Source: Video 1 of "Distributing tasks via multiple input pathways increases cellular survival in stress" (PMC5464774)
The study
The authors expose single Saccharomyces cerevisiae cells in a microfluidic device (ALCATRAS) to changing levels of sorbitol, which raises external osmolarity. They follow the kinase Hog1 and cell volume. Two input pathways, the Sln1 and Sho1 branches, converge on Pbs2, which activates Hog1.

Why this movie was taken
It goes with the comparison of strains in a single step to 1 M sorbitol. Images overlay DIC (grey) and fluorescence (green, Hog1-GFP); where Hog1-GFP lies in the cell is used as a read-out of the network. Three labelled groups, each of four small panels: WT (left), Ssk1Δ (middle; only the Sho1 branch left) and Ste11Δ (right; only the Sln1 branch left). Each panel shows cells held between two pillars of the device. The clock at lower right runs from 00:00 to 01:28, apparently hours:minutes (usual sampling in the paper is 2 min). The moment of the step is not marked in the frames seen. No scale bar.

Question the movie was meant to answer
Does the distribution of Hog1-GFP within cells change over time in the step, and does this differ between the three strains?

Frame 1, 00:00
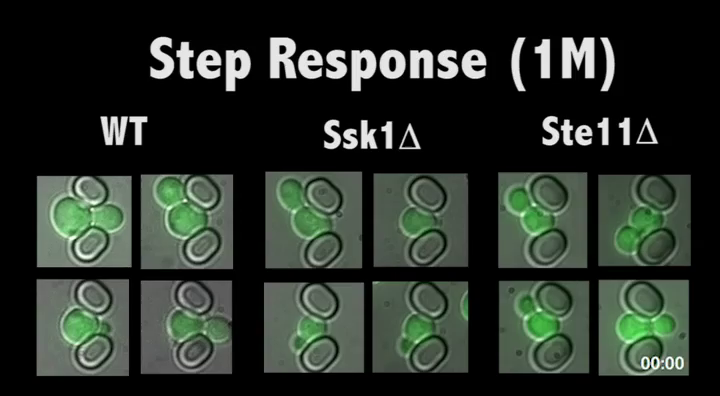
These budding yeast cells, each held between two pillars with or without an attached bud, are being watched for how they sense a loss of water. When external osmolarity rises, water leaves the cell, and volume and turgor fall. From other work, the Sln1 phosphorelay then stops inhibiting Ssk1, which activates the kinases Ssk2/22, while the Sho1 branch acts through Ste11. Both routes activate Pbs2, which doubly phosphorylates Hog1. Active Hog1 accumulates in the nucleus, changes transcription, and promotes glycerol retention and synthesis until volume recovers and the pathway shuts off. Deleting SSK1 leaves only the Sho1 input and deleting STE11 only Sln1, so the 1 M sorbitol step asks what each branch contributes to the speed and duration of Hog1's nuclear stay.

At 00:00 the network looks unstimulated in all three strains: Hog1-GFP fills mothers and buds diffusely, with no compact bright nucleus, as expected if inactive Hog1 shuttles between cytoplasm and nucleus. Patches of weaker signal within some cells are probably vacuoles, which exclude the protein. The cells are rounded and full, consistent with normal turgor. Some Ste11Δ cells are brighter overall, but total brightness may reflect expression or display scaling; localisation is the read-out of activity.

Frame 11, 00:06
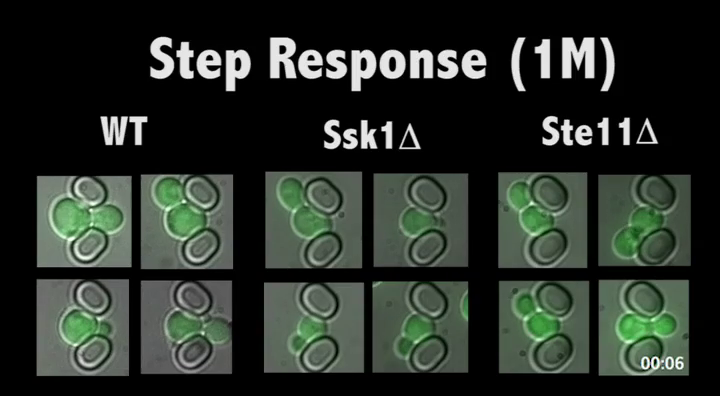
The cells are growing and the osmostress network stays at its unstimulated baseline through these six minutes. A small bud comes into view on the upper-right Ssk1Δ cell, and the attached cells of the lower-right Ssk1Δ and lower-left Ste11Δ mothers enlarge slightly, as expected when turgor stretches newly made wall. In WT, Ssk1Δ and Ste11Δ alike, Hog1-GFP remains spread through mothers and buds without gathering into a compact nuclear spot, and the cells keep their full, rounded outlines. In other work, a step to 1 M sorbitol pulls water out of yeast within about a minute and drives Hog1 into WT nuclei within a few minutes. Continued growth without shrinkage or relocation therefore suggests that the sorbitol has not yet reached the cells, rather than that signalling is slow.

This stretch probably serves as the pre-stress reference: with either branch missing, resting Hog1 is distributed much as in WT. Cells of all three strains dim a little, typically by about a tenth, and one attached Ste11Δ cell has shifted against its neighbour, but neither comes with nuclear enrichment. The shared dimming is probably bleaching.

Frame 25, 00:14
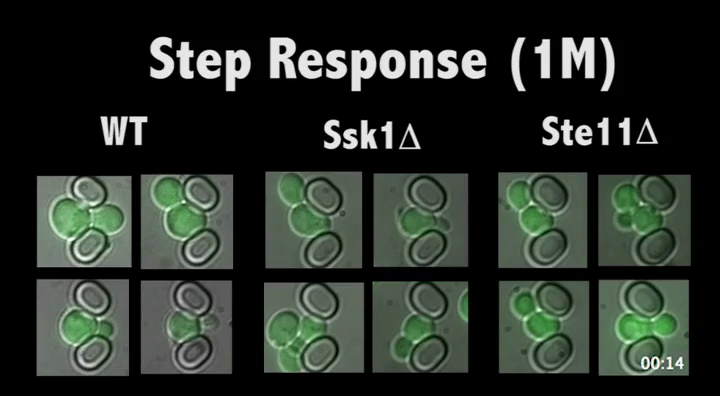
The osmostress network still sits at its resting state in all three strains while buds go on growing. The lower-right Ssk1Δ bud widens by roughly a quarter between 00:06 and 00:14, and the tip of the upper-right Ssk1Δ bud moves steadily outward. Such expansion needs turgor, so it argues that the cells have lost no water. Hog1-GFP stays diffuse in mothers and buds with no compact nuclear spot, which extends the probable pre-stress baseline to 00:14 and again shows no obvious resting difference when one input branch is missing.

The company the trapped cells keep also changes. Around one Ssk1Δ cell, neighbours appear by 00:08, probably carried in by flow. A WT cell loses its large neighbour between 00:10 and 00:12, leaving a small, faint body, perhaps a bud. Beside one Ste11Δ mother, the attached cell swings around and exposes a smaller cell. None of these rearrangements comes with Hog1 relocation, so they do not indicate pathway activation.

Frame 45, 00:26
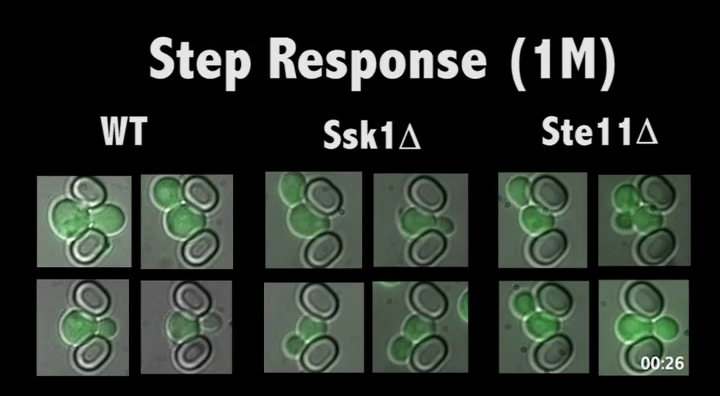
The cells are still growing rather than responding to osmotic stress. Buds or attached daughters in several panels, such as the two lower WT cells and the two right-hand Ssk1Δ cells, look modestly larger by 00:26 than at 00:14. Yeast buds expand when turgor stretches newly made wall, and a 1 M sorbitol step would normally stop this growth abruptly, at least for a time. The gradual enlargement, with no shrinkage of the mothers, therefore strengthens the reading that sorbitol has not yet reached the cells, though some of it could be rotation or focus. The faint body beside one WT cell persists and seems to enlarge, which supports its being a bud.

Hog1-GFP remains diffuse in all three strains, with no compact nuclear spot, so neither branch is visibly activated. Between 00:24 and 00:26 one Ssk1Δ cell loses its large neighbours, probably to flow, and keeps a smaller attached cell. Its own Hog1 distribution does not change.

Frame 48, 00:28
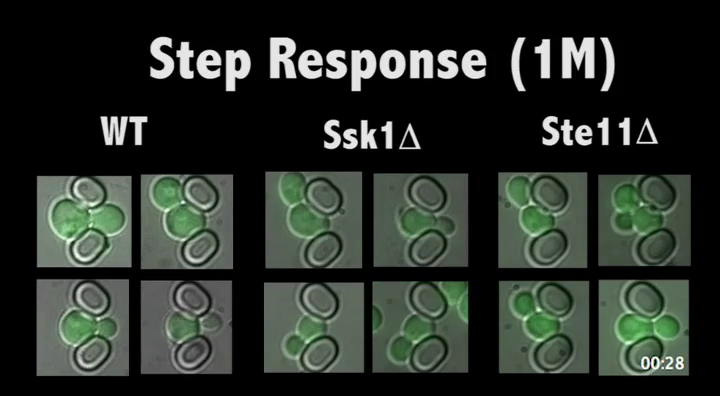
The osmostress network is still at rest in WT, Ssk1Δ and Ste11Δ. Between 00:26 and 00:28, Hog1-GFP stays diffuse in the trapped mothers and their attached cells, with no convincing nuclear accumulation, and the cells keep their size and rounded outlines. Because water loss should precede signalling and does not itself depend on Hog1, the lack of shrinkage in all three strains again points to sorbitol not having arrived, rather than to a defect in either branch. Two minutes is too short to judge further bud growth.

The one clear change is around an Ssk1Δ cell, where loose cells now lie at the edges of its surroundings in a new arrangement. They are probably unattached cells moving with the medium, since yeast cannot swim and growth could not bring them in this quickly. The trapped cell and its smaller companion stay in place, and their Hog1 distribution does not change.

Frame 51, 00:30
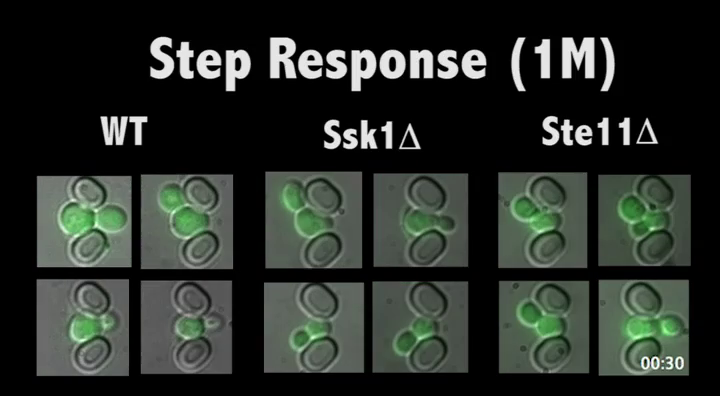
Sorbitol has now almost certainly reached the cells: within these two minutes, mothers and attached cells of WT, Ssk1Δ and Ste11Δ shrink together, and their outlines draw in between pillars that keep their size. Water is probably leaving down the osmotic gradient, collapsing turgor and letting the stretched wall recoil. This loss is passive and needs neither input branch, which fits its appearance in all three strains. The upper-left Ste11Δ pair shows it well, the mother becoming smaller and flatter as its attached cell is drawn in closer. The loose cells near one Ssk1Δ cell also vanish, probably swept off by flow.

Hog1-GFP looks more intense in many shrunken cells, probably because the same protein occupies less volume, though a focus shift could contribute. It remains mostly spread through the cell, without a convincing nuclear spot shared across any strain. The mechanical shock is therefore clear before Hog1 relocation is, and the branches cannot yet be ranked.

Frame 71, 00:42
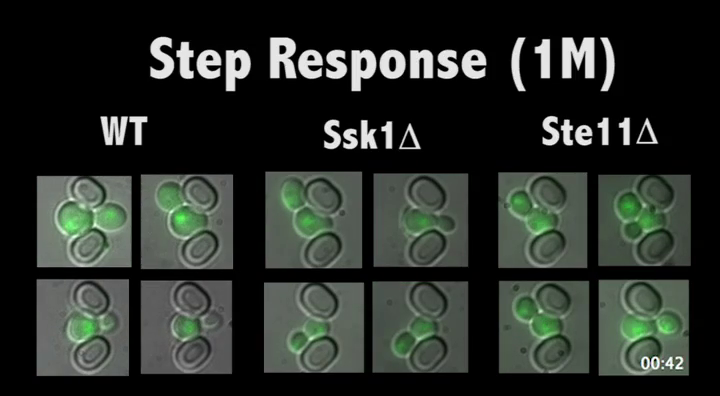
Hog1 is now active in all three strains, and it enters within about two minutes of the shrinkage. By 00:32 Hog1-GFP has gathered into a compact bright spot, probably the nucleus, in most trapped cells. Probably Pbs2 has phosphorylated Hog1, shifting its shuttling toward nuclear import and retention. Because spots form without Ssk1 and without Ste11, either branch alone can drive relocation at 1 M. The Ste11Δ cells are already near their maximum at 00:32, as are most WT cells, whereas the mothers of the two lower Ssk1Δ pairs fill their nuclei only by about 00:34 to 00:38. Nuclear loading may therefore be a little slower without the Sln1 branch, but this rests on few cells with weak signal.

After this fast entry, the nuclear pool holds or slowly declines. At 00:42 spots remain clear in the WT mothers and are still present in the Ssk1Δ mothers, while several Ste11Δ spots, especially in the upper-left mother and the lower-left pair, are fading, as is the attached cell of the upper-left Ssk1Δ pair.

The cells have also begun to refill. By 00:42 their free edges have regained roughly a quarter to a half of the lost distance, and more in some Ste11Δ cells, which fits early glycerol accumulation drawing water back.

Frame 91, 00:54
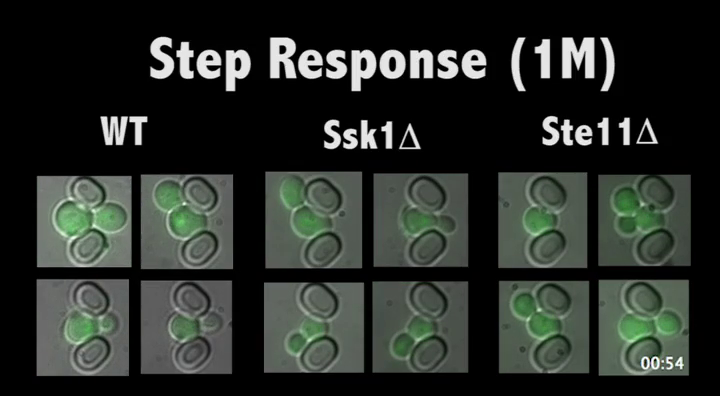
The osmostress network is now switching off in all three strains as the cells refill, with Hog1-GFP leaving its probable nuclear spots and spreading back through the cells. By 00:54 the free edges of WT and Ssk1Δ cells have regained a little over half to about three quarters of the distance lost, and Ste11Δ cells about 70% or more, some being back at their pre-stress outline. Returning turgor, probably through glycerol, should stop the sensors driving Pbs2, and phosphatases (in other work Ptp2/3 and Ptc1, PMC9428294) then strip Hog1 so that it leaves the nucleus.

Exit is gradual and uneven. The Ste11Δ cells switch off earliest as a group: the lower pairs are mostly diffuse by about 00:50 and the upper-right cells by about 00:54. The upper-right and lower-left WT mothers keep a weak spot at 00:54, some 24 minutes after shrinkage. The upper-left Ssk1Δ mother holds a clear spot until about 00:48, and the upper-right Ssk1Δ mother keeps the most persistent one, still evident at 00:54, so losing the Sln1 branch does not uniformly shorten the response. That the earliest-refilling strain also exits first fits volume recovery ending the signal, though four panels per strain cannot establish it. The upper-left Ste11Δ mother's neighbour disappears between 00:42 and 00:44, probably washed away.

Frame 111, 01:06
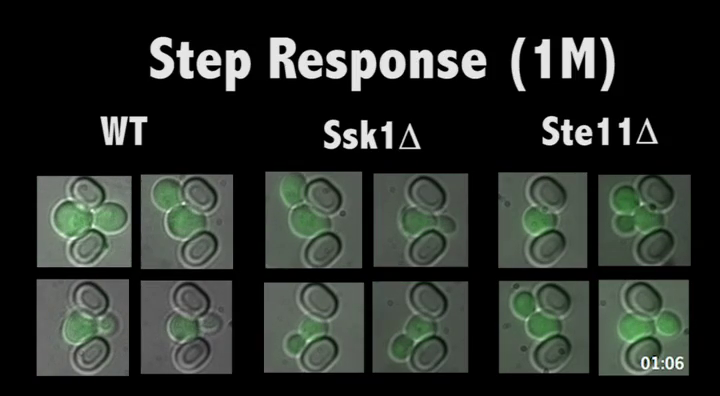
The last cells switch Hog1 off, leaving all three strains with the diffuse Hog1-GFP pattern they had before stress. The upper-right and lower-left WT mothers lose their remaining probable nuclear spots by about 00:58 to 01:00, half an hour after shrinkage. The slowest cell is the upper-right Ssk1Δ mother, whose weak spot is still discernible at 00:58 and fades only between about 01:00 and 01:06. Ste11Δ cells show no convincing spot in this interval. Either branch alone therefore allows a full on-off cycle, and the Sho1 branch alone can hold Hog1 in the nucleus at least as long as WT.

Refilling continues alongside this exit, mainly in WT and Ssk1Δ. Attached cells of the upper-left WT, lower-left Ste11Δ and both lower Ssk1Δ panels widen by about 5 to 10%, while most Ste11Δ mothers have nearly levelled off. The return is smooth, with none of the abrupt swelling that sorbitol removal should cause, so the cells have probably adapted while the stress persists. In other work, Hog1-driven glycerol accumulation restores volume and turgor, removing the signal that activated Hog1. The upper-right Ssk1Δ bud does not enlarge, so renewed bud growth is not yet evident there.

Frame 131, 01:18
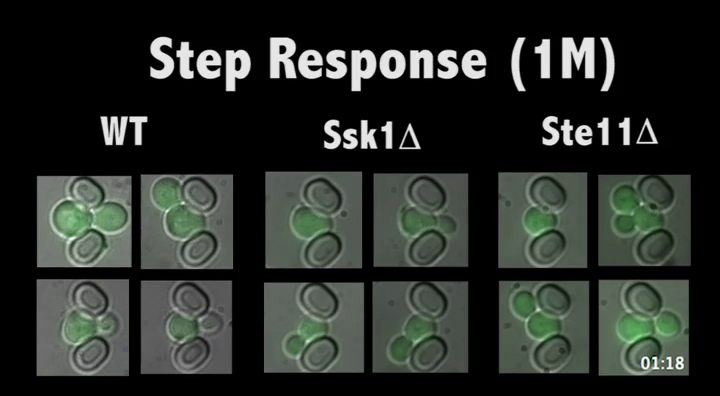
The osmostress network stays switched off in all three strains, now about 48 minutes after the shrinkage. Hog1-GFP remains diffuse in WT, Ssk1Δ and Ste11Δ cells, with no nuclear spot returning; the faint speckles in the upper-right WT mother come and go without building into one. With no abrupt swelling to suggest sorbitol removal, this supports stable adaptation, in which retained glycerol probably balances the outside and leaves the sensors with little to report. Neither single-branch strain shows a second wave of activation.

WT and Ssk1Δ cells still gain a little size, and several attached cells, such as those of the upper WT pairs and the lower Ssk1Δ pairs, are about back at their pre-stress diameter. Most Ste11Δ outlines have almost levelled off. This slow gain could be the end of refilling, the restart of growth, or both. It is slower than the bud growth seen over a similar time before the stress, and the bud of the upper-right Ssk1Δ cell barely enlarges, so shutting off Hog1 does not appear to restore fast expansion at once. Polarised secretion may lag behind turgor.

The upper-left Ssk1Δ mother loses its neighbour between 01:06 and 01:08, probably to flow, with no change in its own Hog1 distribution.

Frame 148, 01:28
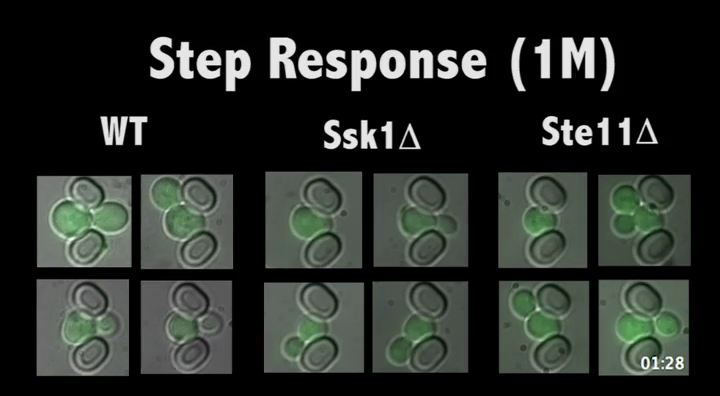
The osmostress network did not visibly change over these last ten minutes and ends the movie at rest. Almost an hour after the shrinkage, Hog1-GFP is still diffuse in WT, Ssk1Δ and Ste11Δ cells. The patchiness in the upper-right WT mother shifts from frame to frame without forming a nuclear spot, and probably reflects vacuoles and organelles that exclude Hog1. Most outlines are close to their final size, with neither swelling nor renewed shrinkage, which fits adapted cells balancing persistent sorbitol with retained glycerol. The lower-right Ssk1Δ bud still edges outward and has about regained its pre-stress width, but the small buds of the lower WT cells and the upper-right Ssk1Δ cell do not enlarge clearly, so any recovery of their growth is still slow.

Across the movie, Hog1 makes one transient visit to the nucleus in each strain, so either branch alone can start the response and let it shut off. Establishing differences in speed or duration between the branches would need nuclear enrichment measured in many more cells.

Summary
Budding yeast detect water loss through the Sln1 and Sho1 branches, which converge on Pbs2 and Hog1. From 00:00 to 00:28 the cells were unstressed: Hog1-GFP was diffuse and several buds grew. By 00:30 cells of all three strains had shrunk together, marking the probable arrival of sorbitol, since water loss needs neither branch. Hog1-GFP gathered into compact, probably nuclear spots by 00:32, as expected if active Pbs2 favours Hog1 import and retention. The spots faded unevenly between about 00:40 and 01:06, and Hog1 stayed diffuse to 01:28.

The cells began refilling almost at once. Their free edges had regained half the lost distance by about 00:44 to 00:54 in WT, about 00:50 to 00:52 in the Ssk1Δ cells that could be followed, and about 00:36 to 00:46 in Ste11Δ. Most cells ended at or near their pre-stress size. Gradual refilling alongside Hog1 exit fits glycerol accumulation restoring turgor and removing the signal, although neither glycerol nor phosphorylation was imaged.

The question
Hog1-GFP distribution does change over time, and the movie shows this clearly. It is diffuse through 00:28, concentrated in probable nuclei from 00:32, and diffuse again in all strains by about 01:06. Either branch alone therefore supports a complete on-off cycle at 1 M.

Whether the strains differ is only partly answered. Spots are present in all three by 00:32, but the mothers of the two lower Ssk1Δ pairs reach full enrichment a few minutes later than most WT and Ste11Δ cells, a hint of slower loading through Sho1 alone. Nuclear enrichment falls by half earliest in Ste11Δ (about 00:40 to 00:52) and at about 00:50 to 00:56 in WT mothers. Ssk1Δ is the most variable (about 00:40 to 01:00), and its upper-right mother holds the longest-lived spot. Four panels per strain, without a nuclear marker, cannot establish these differences.

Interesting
1. Ste11Δ cells both refill and lose nuclear Hog1 earliest. Faster volume recovery may end the signal sooner, or the chambers may have differed in sorbitol delivery. Moderately sure of the trend, unsure of the cause; test with a flow dye, a nuclear marker and volume measured in many single cells.

2. Bud growth stays slow after Hog1 shut-off. The upper-right Ssk1Δ cell's bud grows between 00:00 and 00:28, yet it is only slightly larger at 01:28. Other attached cells mainly regain their earlier size or slightly exceed it, so refilling and growth are hard to separate. Polarity or cell-cycle progress may recover later than volume. Moderately sure; test with polarity, septin and cell-cycle markers, plus mock-switch controls.

3. Hog1 exit varies within a strain and between touching cells: in the upper-left Ssk1Δ pair the attached cell fades by about 00:42, while its mother keeps a clear spot to about 00:48. Cells may differ in glycerol production, size or phosphatase level. Fairly sure of the variation, unsure of its cause; test with a nuclear marker and z-stacks.

